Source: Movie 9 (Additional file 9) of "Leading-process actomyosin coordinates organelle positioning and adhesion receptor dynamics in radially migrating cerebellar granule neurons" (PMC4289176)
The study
The authors culture cerebellar granule neurons from postnatal day 7 mice and use time-lapse spinning-disk confocal imaging to ask what part myosin II motors and F-actin play in organelle positioning and cell adhesion in these neurons.

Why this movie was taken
It belongs to tests on stationary (non-migrating) neurons, where the Golgi can be followed without movement of the whole cell. Green is GalNAcT2-YFP (Golgi apparatus); red is H2B-mCherry (nucleus). Cells were filmed for 5 min at about 15 s intervals before, and every 10 min for 1 h after, adding blebbistatin, a myosin II inhibitor (caption says 100 mM, probably µM; the figure legend says 50 µM). The caption describes two planes, before treatment (left) and 60 min after (right), but this file shows a single panel, so it is unsure which of the two it is. Printed clock (h:min:s) runs from about 8 s to 5 min 18 s. Scale bar 10 µm.

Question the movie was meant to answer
How does the Golgi behave over about 5 min in a stationary neuron, in a test of whether myosin II activity matters for it?

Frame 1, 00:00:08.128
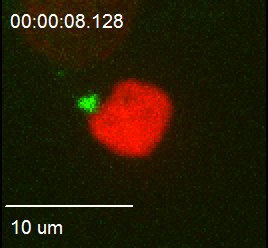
This cerebellar granule neuron keeps its Golgi as one compact body against the nucleus, the usual arrangement when a centrosome gathers Golgi membranes. GalNAcT2-YFP, an enzyme resident in Golgi cisternae, marks a cluster under 2 µm across, and H2B-mCherry marks the chromatin of a nucleus about 6.2 by 5.4 µm. In animal cells generally, dynein carries Golgi membranes along microtubules toward the centrosome [PMC4620150], while actin and myosin II help vesicles leave [PMC5665954]. In migrating granule neurons, the centrosome and Golgi typically move into the leading process before the nucleus follows, and actomyosin is thought to help pull them [PMC5331215]. Here the soma stays put, so any Golgi movement should reflect forces inside the cell. Blebbistatin tests this by holding myosin II in a state that binds actin weakly [PMC6050972]; I can't tell whether this panel precedes the drug or follows it by 60 min.

At the start the Golgi is intact and sits on one side, next to a flattened, slightly indented stretch of the nucleus. That dent, only 0.2–0.3 µm deep, could mean the Golgi–centrosome region presses on the nucleus, or simply be the nucleus's own shape. A small GalNAcT2 speck 3.4 µm away, about twice as bright as the background, may be a Golgi fragment or carrier, or belong to the neighbouring cell. An H2B-poor patch near the Golgi-facing edge is possibly a nucleolus, where chromatin is sparse. The dim neighbouring nucleus probably belongs to a cell expressing little reporter or lying out of focus.

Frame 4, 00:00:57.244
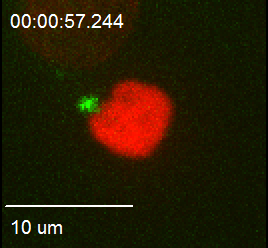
The neuron holds its Golgi in place over these 49 s: the GalNAcT2-YFP cluster stays compact beside the nuclear indentation and within about 0.1 µm of its starting place, while the nucleus moves less than 0.05 µm. The small offset between them appears at once and does not grow, so there is no sustained movement of one relative to the other. Dynein-driven endosomes in axons can travel at nearly 2 µm per second [PMC4674899], so the organelle is probably anchored, with microtubule and any actomyosin forces near balance. Less than a minute of stillness cannot show whether myosin II contributes to that balance.

The GalNAcT2 signal is nearly a fifth weaker while H2B hardly changes, but no fragments spread from the cluster, so bleaching or a slight focus change explains this better than Golgi dispersal. The faint speck is present at every time point at nearly the same spot, so it is real membrane rather than noise. Its lack of travel argues against a carrier in active transit; it may be a resting fragment or belong to the neighbouring cell.

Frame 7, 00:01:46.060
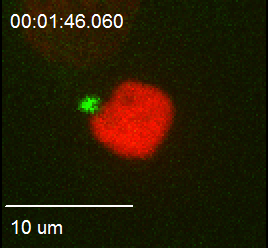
The neuron still holds its Golgi as one compact body beside the nucleus, nearly 100 s into the recording. The GalNAcT2-YFP cluster and the nucleus each drift by only about 0.1 µm, so the Golgi makes no clear movement of its own. This strengthens the case for anchoring, probably to centrosomal microtubules, but does not show whether myosin II contributes.

The GalNAcT2 signal dips and then brightens by about 13% at this one time point, without reaching its starting level. A brief focus or noise fluctuation on top of gradual bleaching would explain that, and no membrane is seen joining the Golgi to supply new enzyme. The distant speck stayed put and clear until about 1:30 and has now nearly faded into the background; it may have left the focal plane.

The nuclear edge facing the Golgi keeps its shallow indentation, still about 0.3 µm deep, so the nucleus is neither relaxing nor being pushed in further beside the organelle. The H2B-poor patch near that edge, possibly a nucleolus, holds its place.

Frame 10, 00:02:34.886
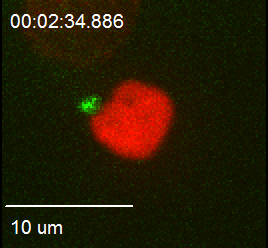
The neuron keeps its Golgi anchored beside the nucleus halfway through the recording, with no net movement of one relative to the other. Because the soma is also still, the forces on the organelle seem to remain balanced. An inactive motor system and opposing active pulls would look the same here, so this stability alone does not reveal myosin II's share.

Within that fixed position, the GalNAcT2-YFP cluster looks dimmer and more uneven, with a brighter core and a weaker extension along its nuclear side. The pattern changes from one time point to the next without a lasting direction, so Golgi cisternae may be shifting slightly through the optical section, but noise could do the same. No separate fragment leaves the cluster.

The H2B-poor patch, possibly a nucleolus, stays in place within a nearly unchanged nuclear outline, so the nucleus shows no clear in-plane rotation over this interval.

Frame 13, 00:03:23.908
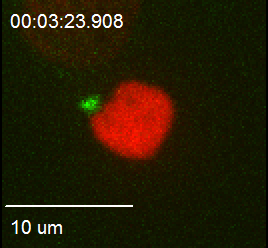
The neuron keeps its Golgi anchored beside the nucleus for another 49 s. The GalNAcT2-YFP cluster and the nucleus move by no more than about 0.1 µm, with no clear separation. At nearly three and a half minutes, this argues against slow, sustained Golgi travel as well as fast transport, although small opposing pulls too brief or weak to resolve could still be acting. Myosin II's share remains open.

The Golgi cluster rounds slightly and then narrows again without shedding membrane, so the uneven pattern noted earlier was probably fluctuation rather than cisternae reorganising. The possible nucleolus and the nuclear outline hold their places, so the nucleus still shows no clear in-plane rotation.

The faint GalNAcT2 speck is discernible about 3.4 µm from the Golgi, toward the neighbouring cell, at the same site as before. Its return to one spot favours tethered membrane drifting in and out of focus over a carrier that departed, but it could belong to either cell.

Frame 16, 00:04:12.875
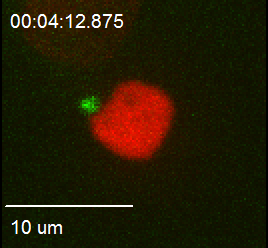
The neuron still holds its Golgi against the nucleus after more than four minutes. The GalNAcT2-YFP cluster again stays within about 0.1 µm of its place, and the nuclear outline barely changes. The position looks actively or passively held rather than slowly drifting, since even a steady creep of 0.1 µm per minute should by now have begun to separate the two. Whether myosin II helps hold it, or has already been inhibited here, remains undecided.

The cluster dims slightly at the end without shedding any visible membrane, and H2B is also fading, so continued bleaching is the simplest reading. The faint GalNAcT2 speck brightens at its usual site around 3:40 and then sinks back toward the background over about 30 s, with no track toward the Golgi. The possible nucleolus keeps its place near the Golgi-facing edge, which again argues against in-plane nuclear rotation.

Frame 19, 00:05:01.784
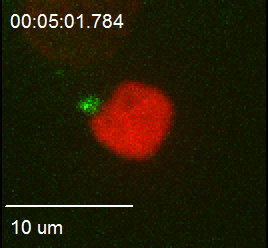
The neuron ends nearly five minutes with its Golgi still compact and anchored against the nucleus. The GalNAcT2-YFP cluster has no net displacement relative to the nucleus beyond about 0.1 µm, and its brighter core, on the side away from the nucleus, only flickers in shape. This steadiness means different things in the two possible panels. Before the drug, it would be a quiet baseline, against which lost motility would be hard to detect. After an hour of blebbistatin, it would suggest that microtubules and other links can hold the Golgi together and in place without full myosin II activity. Only the matching panel can separate these.

The faint GalNAcT2 speck brightens again about 3.4 µm from the Golgi, at its earlier site and without a track between them, so it is probably tethered membrane rather than a carrier in transit.

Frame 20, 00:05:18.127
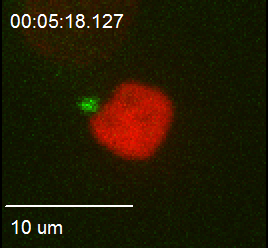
The neuron closes the recording with its Golgi still seated beside the nucleus, and nothing in this last 16 s changes that. The GalNAcT2-YFP cluster looks slightly smaller and its brightest part is now more central, but its centre has not moved measurably relative to the nucleus. This matches the earlier flicker in shape, so it gives no evidence of compaction or of cisternae reorganising.

The faint GalNAcT2 speck is weaker but still at its site, with no membrane seen travelling to the Golgi.

Over the full five minutes, this stationary neuron shows neither sustained Golgi travel nor dispersal. Anchoring through centrosomal microtubules is a likely reason, though neither is labelled. Movements along the optical axis or between frames could be missed, and myosin II's contribution still depends on the matching panel.

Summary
This granule neuron keeps its Golgi as one compact body, under 2 µm across, beside a nucleus about 6.2 by 5.4 µm. In animal cells generally, dynein gathers Golgi membranes toward the centrosome [PMC4620150]. Here anchoring to centrosomal microtubules is probable, but neither structure is labelled.

From 0:08 to 5:18 the GalNAcT2-YFP cluster and the nucleus each shift by no more than about 0.2 µm, and their separation changes by no more than about 0.13 µm without growing. The cluster's outline and brightest core flicker without a lasting direction, and it sheds no visible fragment. A faint GalNAcT2 speck stays at one site 3.4 µm from the Golgi, brightening and fading. The nuclear edge facing the Golgi keeps a shallow dent, 0.2–0.3 µm deep, throughout.

The GalNAcT2 signal falls by about 43% and H2B by about 19%, with one brief Golgi brightening at 1:46. Gradual bleaching with small fluctuations on top fits this better than Golgi dispersal.

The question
The movie partly answers the question. It shows clearly that the Golgi in this stationary neuron stays compact and nearly still in the imaged plane for five minutes; the frames at 0:08, 1:46, 3:23, 4:12 and 5:18 show it in the same place beside the nucleus. It does not show whether myosin II matters.

The companion movies make this stillness notable. In the untreated stationary neuron of Movie 8, the Golgi's main body travels about 3.3 µm around the nucleus between 1:20 and 5:04, and its mean step between frames is about 0.26 µm, against 0.05 µm here. So a stationary soma does not by itself mean a still Golgi. A post-blebbistatin panel, with myosin II's contribution lost, would fit the contrast, but so would a naturally quiet cell before the drug. The clock cannot decide, and the single panel of the jasplakinolide companion (Movie 10) shows a motile Golgi, matching its caption's pre-treatment description, so this file could be a pre-treatment panel too. If it is pre-drug, this cell is a poor one for detecting lost motility; if it is post-drug, the Golgi can stay intact and positioned with myosin II inhibited. One cell, one plane and about 16 s sampling would also miss small or brief movements.

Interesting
1. The Golgi here moves about five times less per frame than in the untreated control neuron of Movie 8. It could have lost myosin II-driven motility, or be more tightly anchored in this cell. Confidence is high for the difference and low for the cause, with one cell of each. Tracking the same cells before and after the drug, with a centrosome label, would test it.

2. A faint GalNAcT2 speck stays about 3.4 µm from the Golgi, toward the neighbouring cell, clear for example at 0:24, 1:13, 3:40 and 4:45. It could be a tethered Golgi outpost or fragment, or the neighbour's own membrane. Confidence is high that it is real signal and low for which cell owns it. A membrane label, a second Golgi marker and faster, brighter imaging would help.

3. An H2B-poor patch, possibly a nucleolus, and the shallow nuclear dent both keep their places near the Golgi, and the outline turns by no more than about 2°. Links between nucleus, centrosome and cytoskeleton may hold this arrangement. Confidence is high for the lack of in-plane rotation and low for the cause. A nucleolar marker and disruption of the LINC complex, which joins nucleus to cytoskeleton, would test this.

